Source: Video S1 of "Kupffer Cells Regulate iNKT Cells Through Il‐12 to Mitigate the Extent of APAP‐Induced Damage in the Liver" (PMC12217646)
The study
The authors give mice an overdose of acetaminophen (APAP) and use intravital microscopy of the liver in living, anaesthetised mice, together with molecular assays, to study invariant natural killer T (iNKT) cells, Kupffer cells (liver macrophages) and neutrophils.

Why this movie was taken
It is the untreated baseline, without APAP, for comparison with movies of injured liver. The mouse is Cxcr6 Gfp/+, a line used to visualise hepatic iNKT cells by GFP (green). The methods say that NK cells were removed with an anti-asialo GM1 antibody in this line; whether this was done for this movie is not stated. Only green is shown, in a single panel; no vessel marker is mentioned. The caption says 10 min were recorded; the general methods give a 20x objective, 2D images every 30 s and 15 min videos, so the exact interval is unsure. No clock or scale bar is visible.

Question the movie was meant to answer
How are iNKT cells distributed in the uninjured liver, and how, if at all, do they move?

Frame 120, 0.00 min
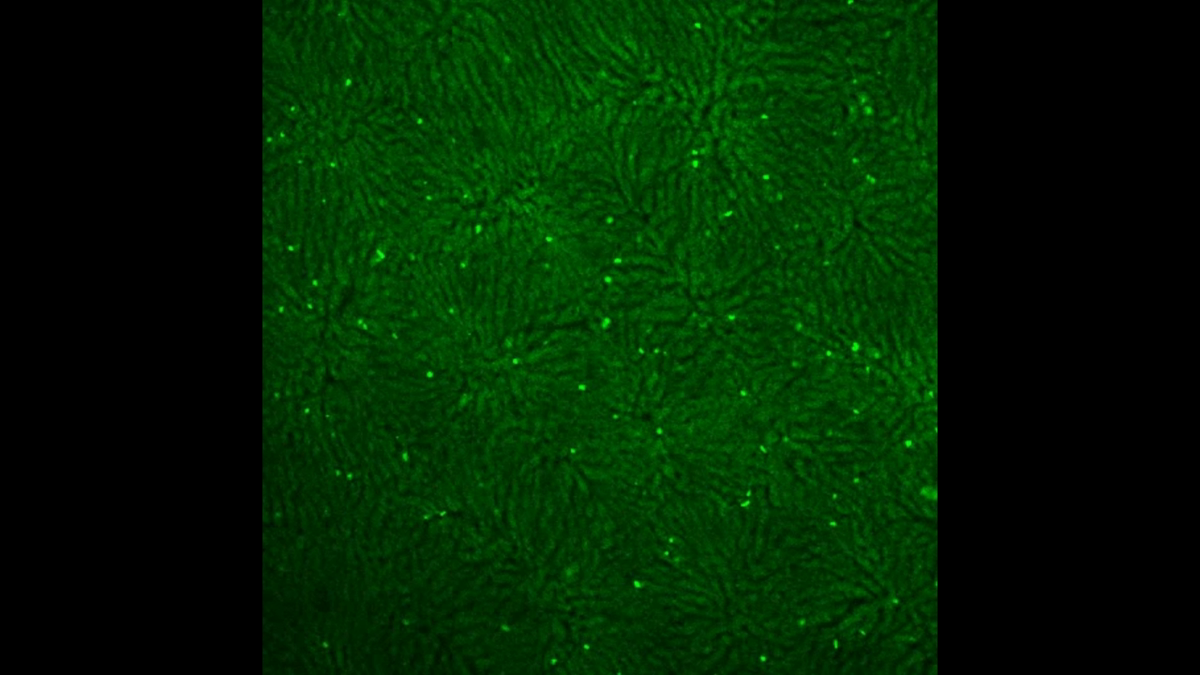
Lymphocytes are spread through an uninjured liver, posted mostly as single cells within its capillary network. The fainter tissue is hepatocyte plates, probably visible by autofluorescence. The dark channels between them are sinusoids, unlabelled blood spaces that in several places converge on a small dark centre, probably a central venule draining a lobule.

The compact bright cells carry the Cxcr6 reporter. In liver this marks many iNKT cells, but also other T cells and NK or ILC1 cells, so identity rests on the mouse line and on any NK depletion. Other work shows that hepatic iNKT cells crawl inside sinusoids, with or against the flow, surveying for lipid antigens on CD1d and for cytokines. Endothelial CXCL16, the CXCR6 ligand, supports their survival there. They tend to stop when activated.

The movie sets the baseline against which APAP injury, which typically kills hepatocytes around central veins, can be judged. Here the plates look continuous, with no evident necrotic gaps. The GFP-positive cells lie across many lobules, with a few pairs or small groups but no massing around the presumed venules. Most are rounded and a few elongated, perhaps crawling or squeezed in a sinusoid; one frame cannot show whether they patrol, drift in blood or stay arrested.

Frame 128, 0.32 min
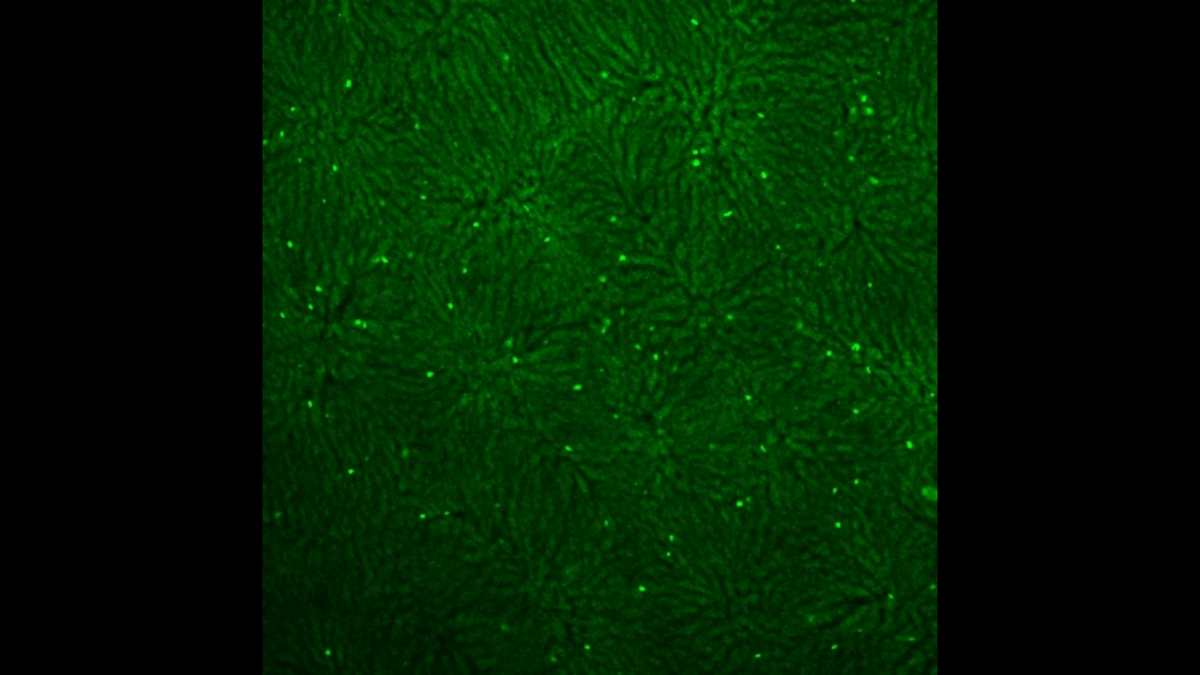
The GFP-positive cells now look like a mixed population of crawlers and cells that hold their posts. Several shift by roughly a cell length or less while the plates and venules around them stay in register. Near the middle of the field, neighbours move in different directions, which tissue drift or passive carriage by blood would not easily explain. Their positions change in small successive steps, and some cells lengthen or round up, as expected of lymphocytes pulling themselves along the sinusoid wall with actin. This fits the intravascular patrolling known for hepatic iNKT cells, although flow is not visible here. Others, including a pair beside a presumed venule, barely move, perhaps pausing or adhering.

One cell bordering a central venule is lost from view late in the interval, and a few others fade or appear. Some may have entered or left with the blood, but a slight focus shift could explain it. The cells do not gather anywhere, consistent with no local recruiting signal.

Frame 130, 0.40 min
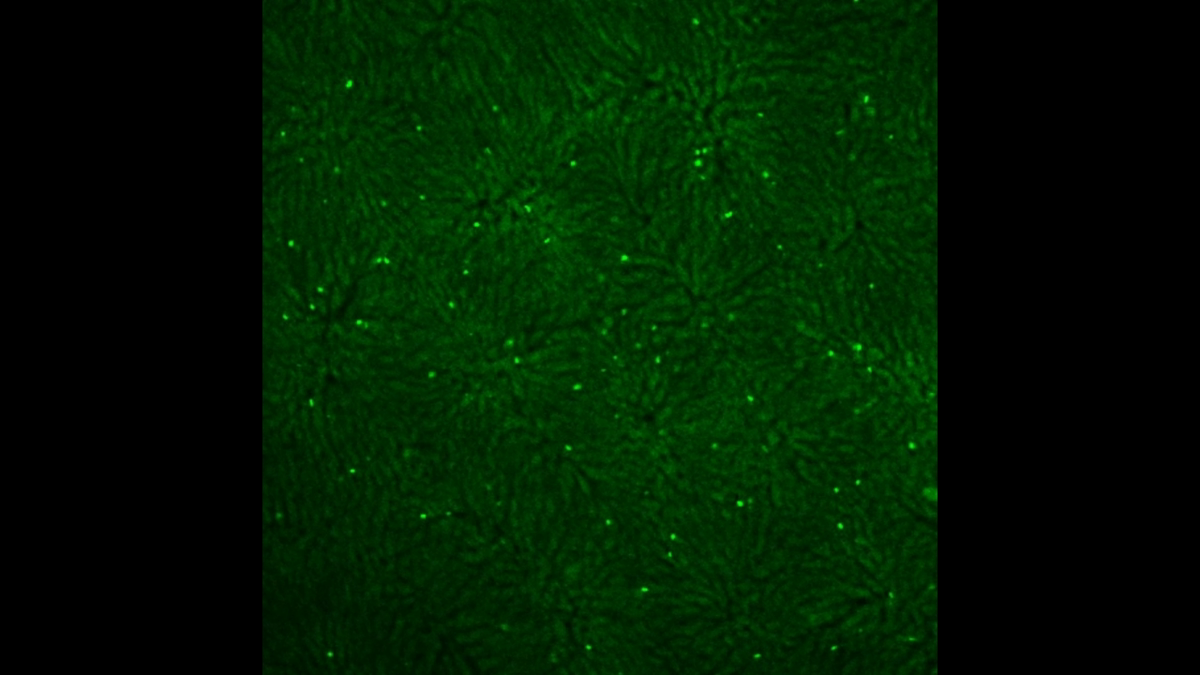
Most GFP-positive cells hold their posts over this interval. Nearly nine in ten match one to one, and none shifts by more than half a cell length, which at patrolling speed is expected in so short a time. Their small shared offset is tissue drift rather than crawling. An elongated cell keeps its place and orientation, so shape alone does not identify a cell on the move. Such cells may be adhering to the sinusoid wall or pausing between bouts of crawling.

A minority changes. Between two presumed venules, several cells come into view with no near neighbour that could have crawled there, while others toward the middle of the field fade or vanish. Beside one venule, the tight pair keeps the brighter companion it already had at the start, and only a fainter fourth spot is new. Cells arriving or leaving in blood could explain single changes, but the plates also dim and shift sideways in the same step, so a change of imaging depth probably accounts for most of it. The one faint newcomer is therefore weak evidence of gathering, and no other venule gains a cluster.

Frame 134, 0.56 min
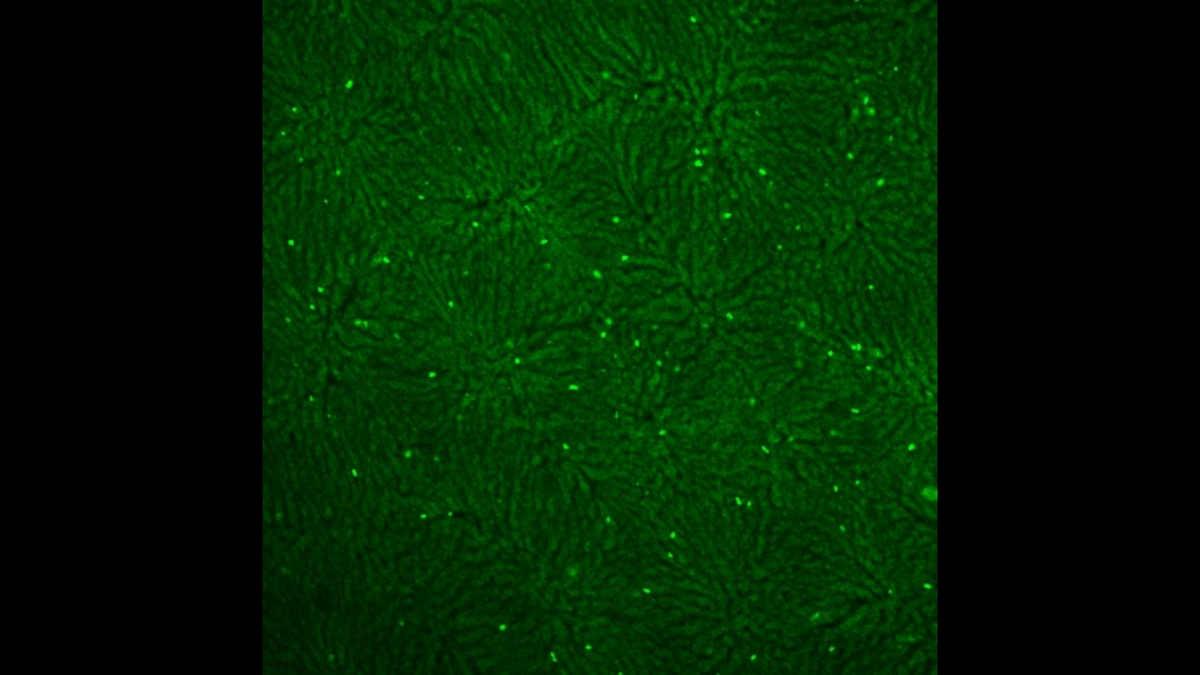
Many GFP-positive cells still hold their posts, now across an abrupt change in the view, which strengthens the case that much of the population is not being exchanged with the blood. Beside one venule the tight pair and its brighter companion stay in place, so they are probably adherent or paused rather than passing in blood. The fainter companion dims, which further weakens the hint of gathering there.

Little moves at first. Then, in a single step, ten or more cells appear across several lobules while others fade or vanish. Crawling lymphocytes should leave graded, traceable paths, and few of these do. The cells that can be followed advance by roughly their usual step at that moment, so a missing stretch of time is an unlikely cause. Because the hepatocyte plates brighten at the same moment, a shift in imaging depth probably explains much of this turnover, though blood-borne cells could contribute. The newcomers are scattered, apart from two beside an existing cell near the field's edge, so no common recruiting signal is evident.

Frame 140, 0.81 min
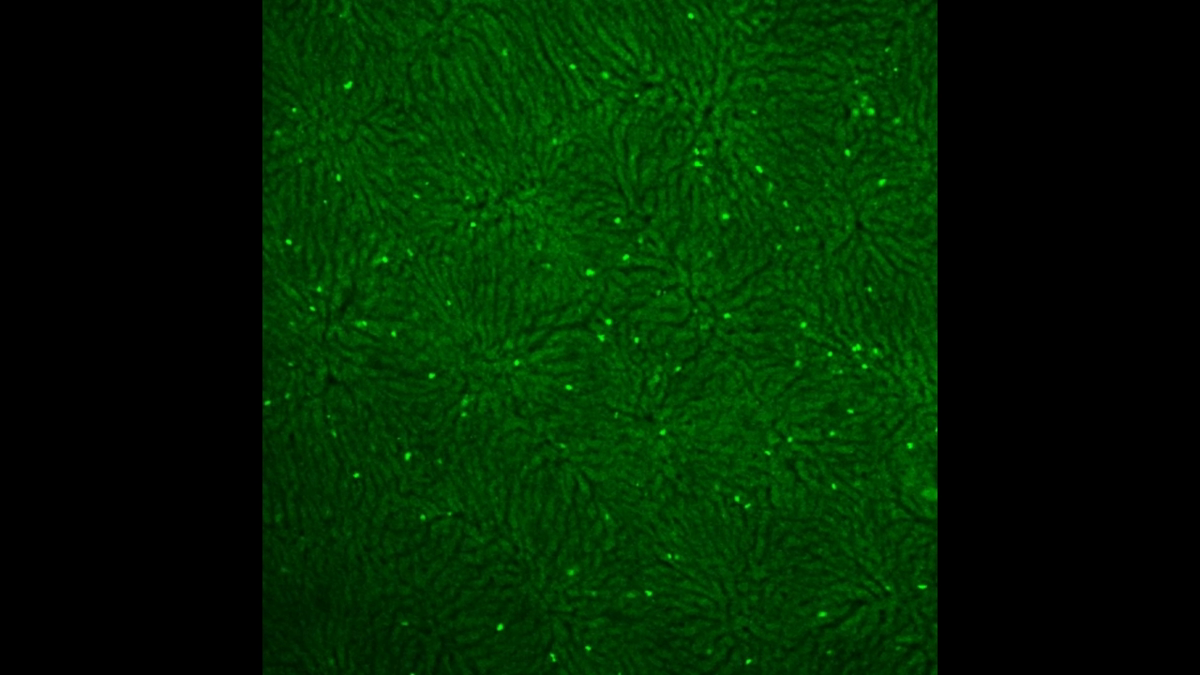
Crawling is now clearest in a minority of GFP-positive cells, while most hold their posts. One bright cell between two presumed venules advances about a cell length in small successive steps, while close neighbours stay nearly still. Another elongated cell creeps more slowly the same way. Such slow, graded progress fits actin-driven crawling along the sinusoid wall, since free carriage by blood would be far faster. A third cell, near another venule, shifts slightly and rounds up, perhaps between steps.

Midway, scattered cells appear or vanish abruptly. The best-traced crawler takes no longer step at that moment, so a long time gap is an unlikely cause here; a depth shift or arrival in blood remains possible. One cell seems to jump beside another, but with no intermediate positions these may be two different cells.

The cluster beside a venule persists without growing, so the cells still show no sign of collective recruitment.

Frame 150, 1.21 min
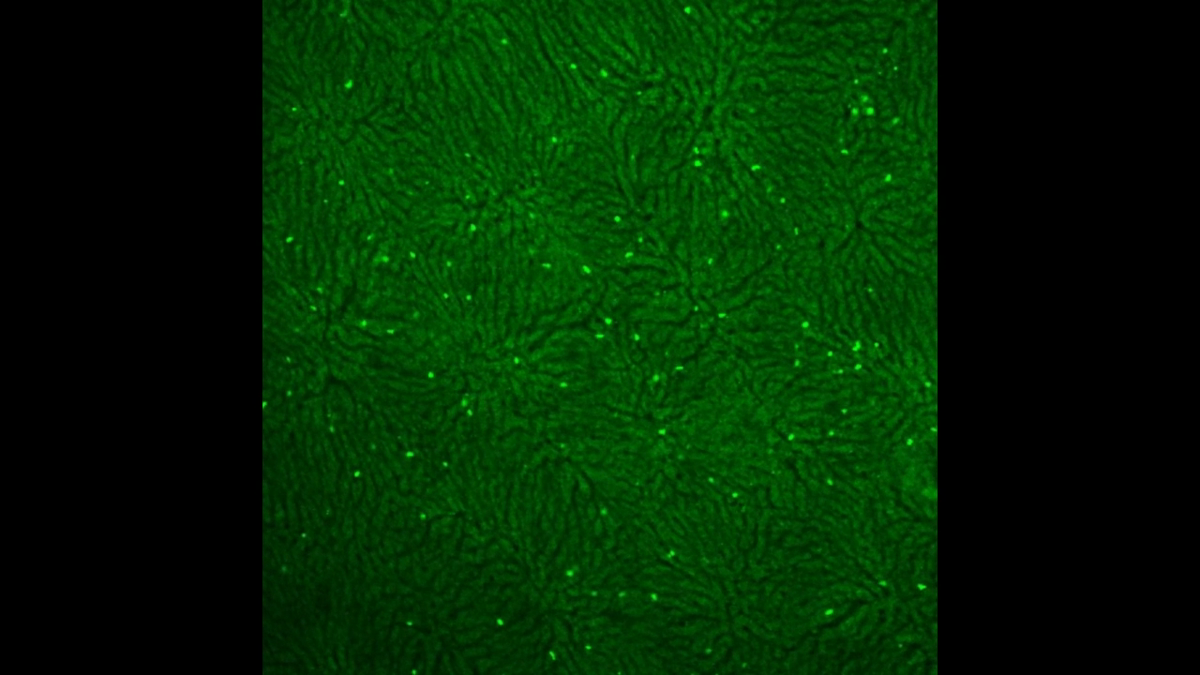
GFP-positive cells keep patrolling as individuals, with no shared heading. Beside the venule toward one side of the field, an elongated cell creeps outward by about a cell length while the venule stays in register. Near a more central venule, another stretches and edges inward. If these dark centres are central venules, sinusoidal blood should drain toward them, so the outward mover is probably working against the flow. That favours actin-driven crawling over passive carriage, as known for hepatic iNKT cells, although flow itself is not visible.

Most other cells stay within a fraction of a cell length of their posts, including the pair beside a venule. Within one loose group, a cell shifts slightly while its neighbours hold, so the group is not locked together.

One cell between the central venules brightens in place, more like entry into the focal plane than recruitment. Other scattered cells appear or fade, but no group grows clearly.

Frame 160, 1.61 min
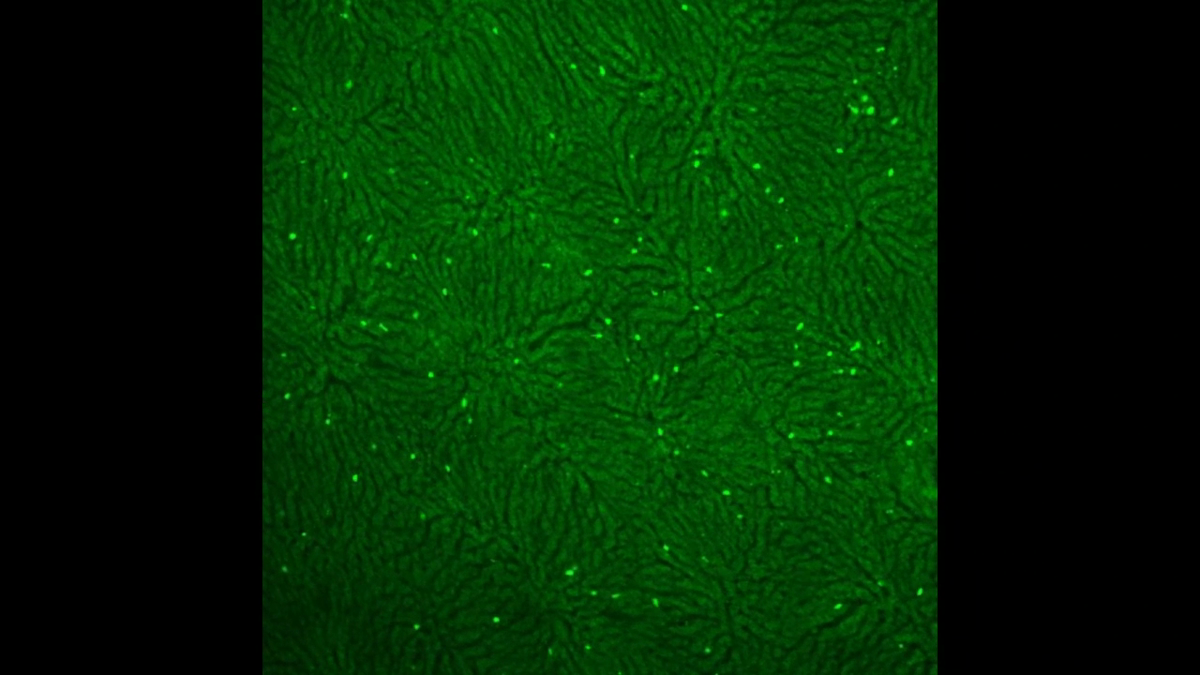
Slow crawling now shows in more GFP-positive cells, because small steps add up over an interval with no abrupt change in the view. Below the field's centre, two neighbouring cells edge the same way by about a cell length, probably along nearby sinusoids. An elongated cell near a venule at the lower edge creeps inward by about one and a half cell lengths, while two neighbours farther along that edge draw apart, each by about a cell length, as the plates stay in register. These differing headings argue against tissue drift, and the steady steps favour actin-driven crawling. The "resident" majority in earlier notes therefore probably includes slow patrollers, although the pair beside its venule still holds its post.

Two cells near the centre fade progressively almost in place, more like sinking out of focus than leaving in blood. In the small cluster near one upper edge, an additional cell is resolved, but its neighbours do not converge, so recruitment remains unsupported.

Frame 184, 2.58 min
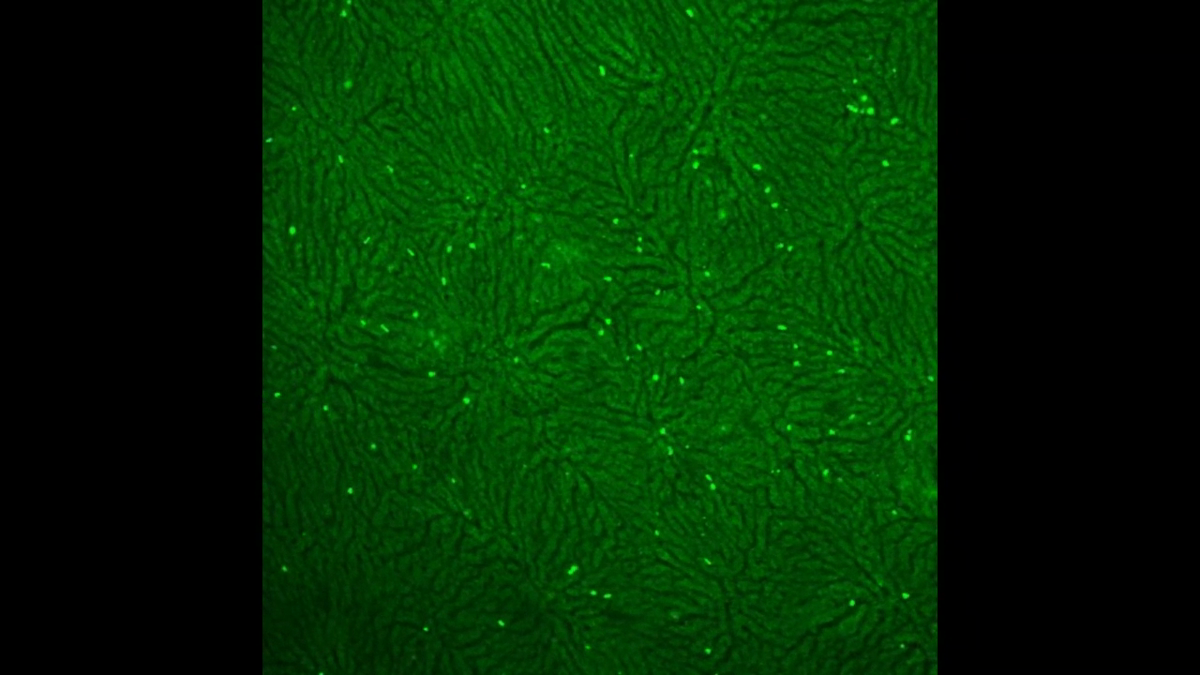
Patrolling continues, and the clearest crawlers now cover about three cell lengths without an abrupt change in the view. An elongated cell just left of the central venule creeps toward it in small steps, while a cell from the loose group on the venule's other side also heads for it, leaving its neighbours. The two therefore travel in opposite directions in the tissue but toward the same venule. A third cell, below the venule, edges away from it by about two cell lengths. With the plates in register, these opposed headings and even steps exclude tissue drift and again point to actin-driven crawling. If blood drains into this venule, the first two are probably moving with the flow and the third against it, so heading inward need not mean attraction.

Near the lower middle, a crawler advances about two cell lengths and comes to lie beside a cell that moves far less. This shows how pairs can form by chance meetings during patrol, although contact or signalling cannot be judged. The loose group thins as one member leaves and another dims almost in place, probably sinking out of focus. The pair beside its venule and the upper cluster persist without growing, so recruitment remains unsupported.

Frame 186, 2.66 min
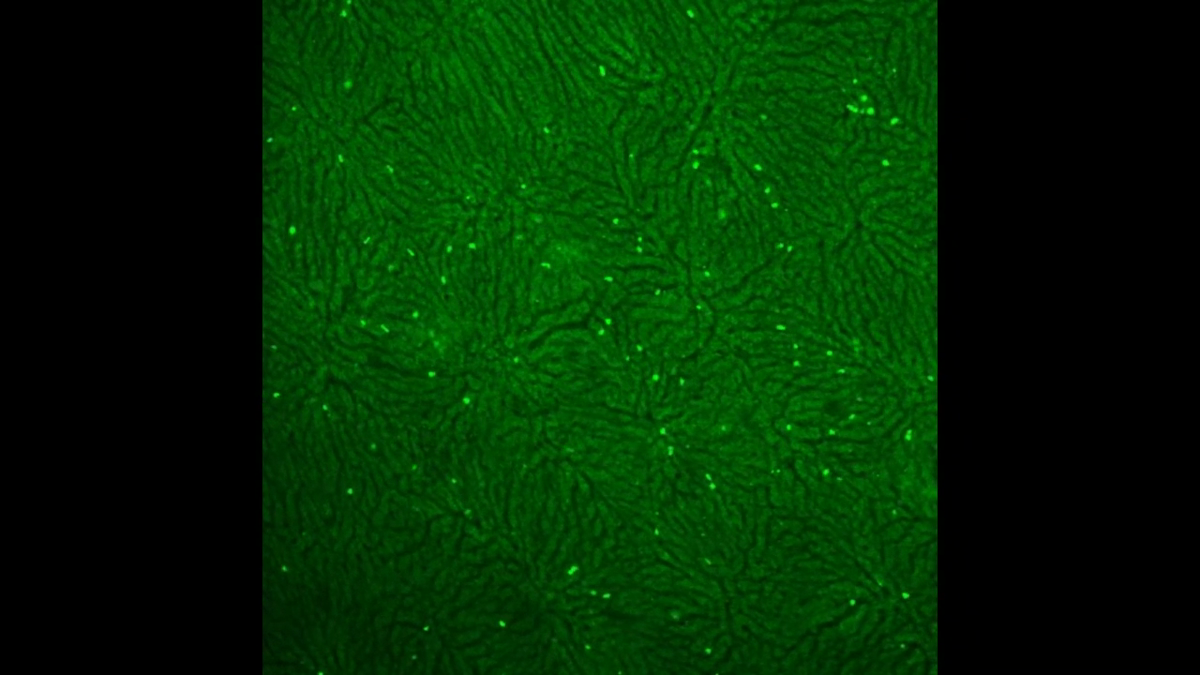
The GFP-positive cells hold their posts over this brief interval, and almost all of them match one to one. At the crawling speeds seen so far, they would be expected to cover only a small fraction of a cell length, so this stillness does not mean that patrolling has stopped. The pair beside its venule, the upper cluster and the crawler that met a slower neighbour all keep their arrangement.

The only other changes are faint. About five cells dim slightly where they sit, one spot in the upper right brightens without a visible path, and a blurred cell right of the centre becomes a little more distinct. Small brightness changes in place fit a slight change of imaging depth better than cells arriving or leaving in blood, although for a single spot arrival cannot be excluded. Nothing here suggests recruitment or detachment.

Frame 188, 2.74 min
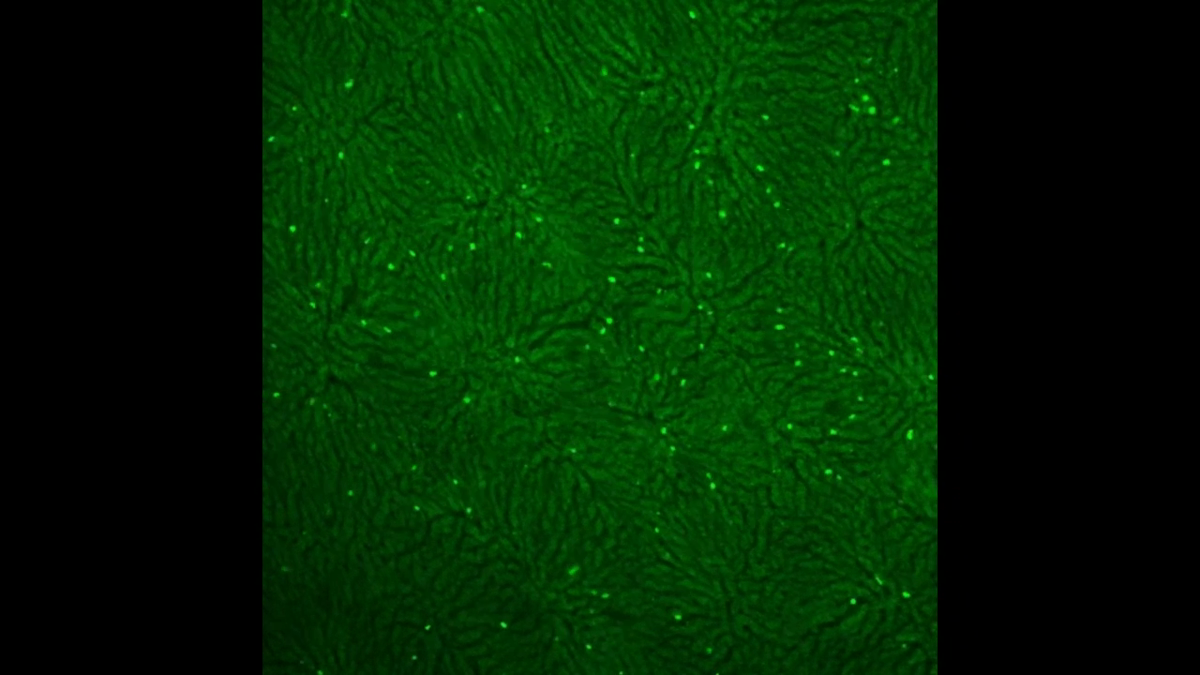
The GFP-positive cells mostly stay at their posts, while a slightly different layer of the sinusoid network seems to come into view. Many cells match one to one across the interval, including the pair beside its venule, so the population is not being replaced by blood flow.

Scattered cells appear at once around the upper-left-of-centre venule, beside the left-hand venule and on the right side, without traceable paths, while others dim in place. Below the centre, one cell fades as its close neighbour brightens, and a blurred cell near an upper venule sharpens where it sits. Hazy patches over the plates clear and one venule becomes better defined. Together these favour a depth shift over coordinated arrival, though single cells could have come in blood.

The extra cells near venules are therefore probably residents of another layer, and one plane undercounts the population. The upper cluster dims rather than grows, so recruitment remains unsupported.

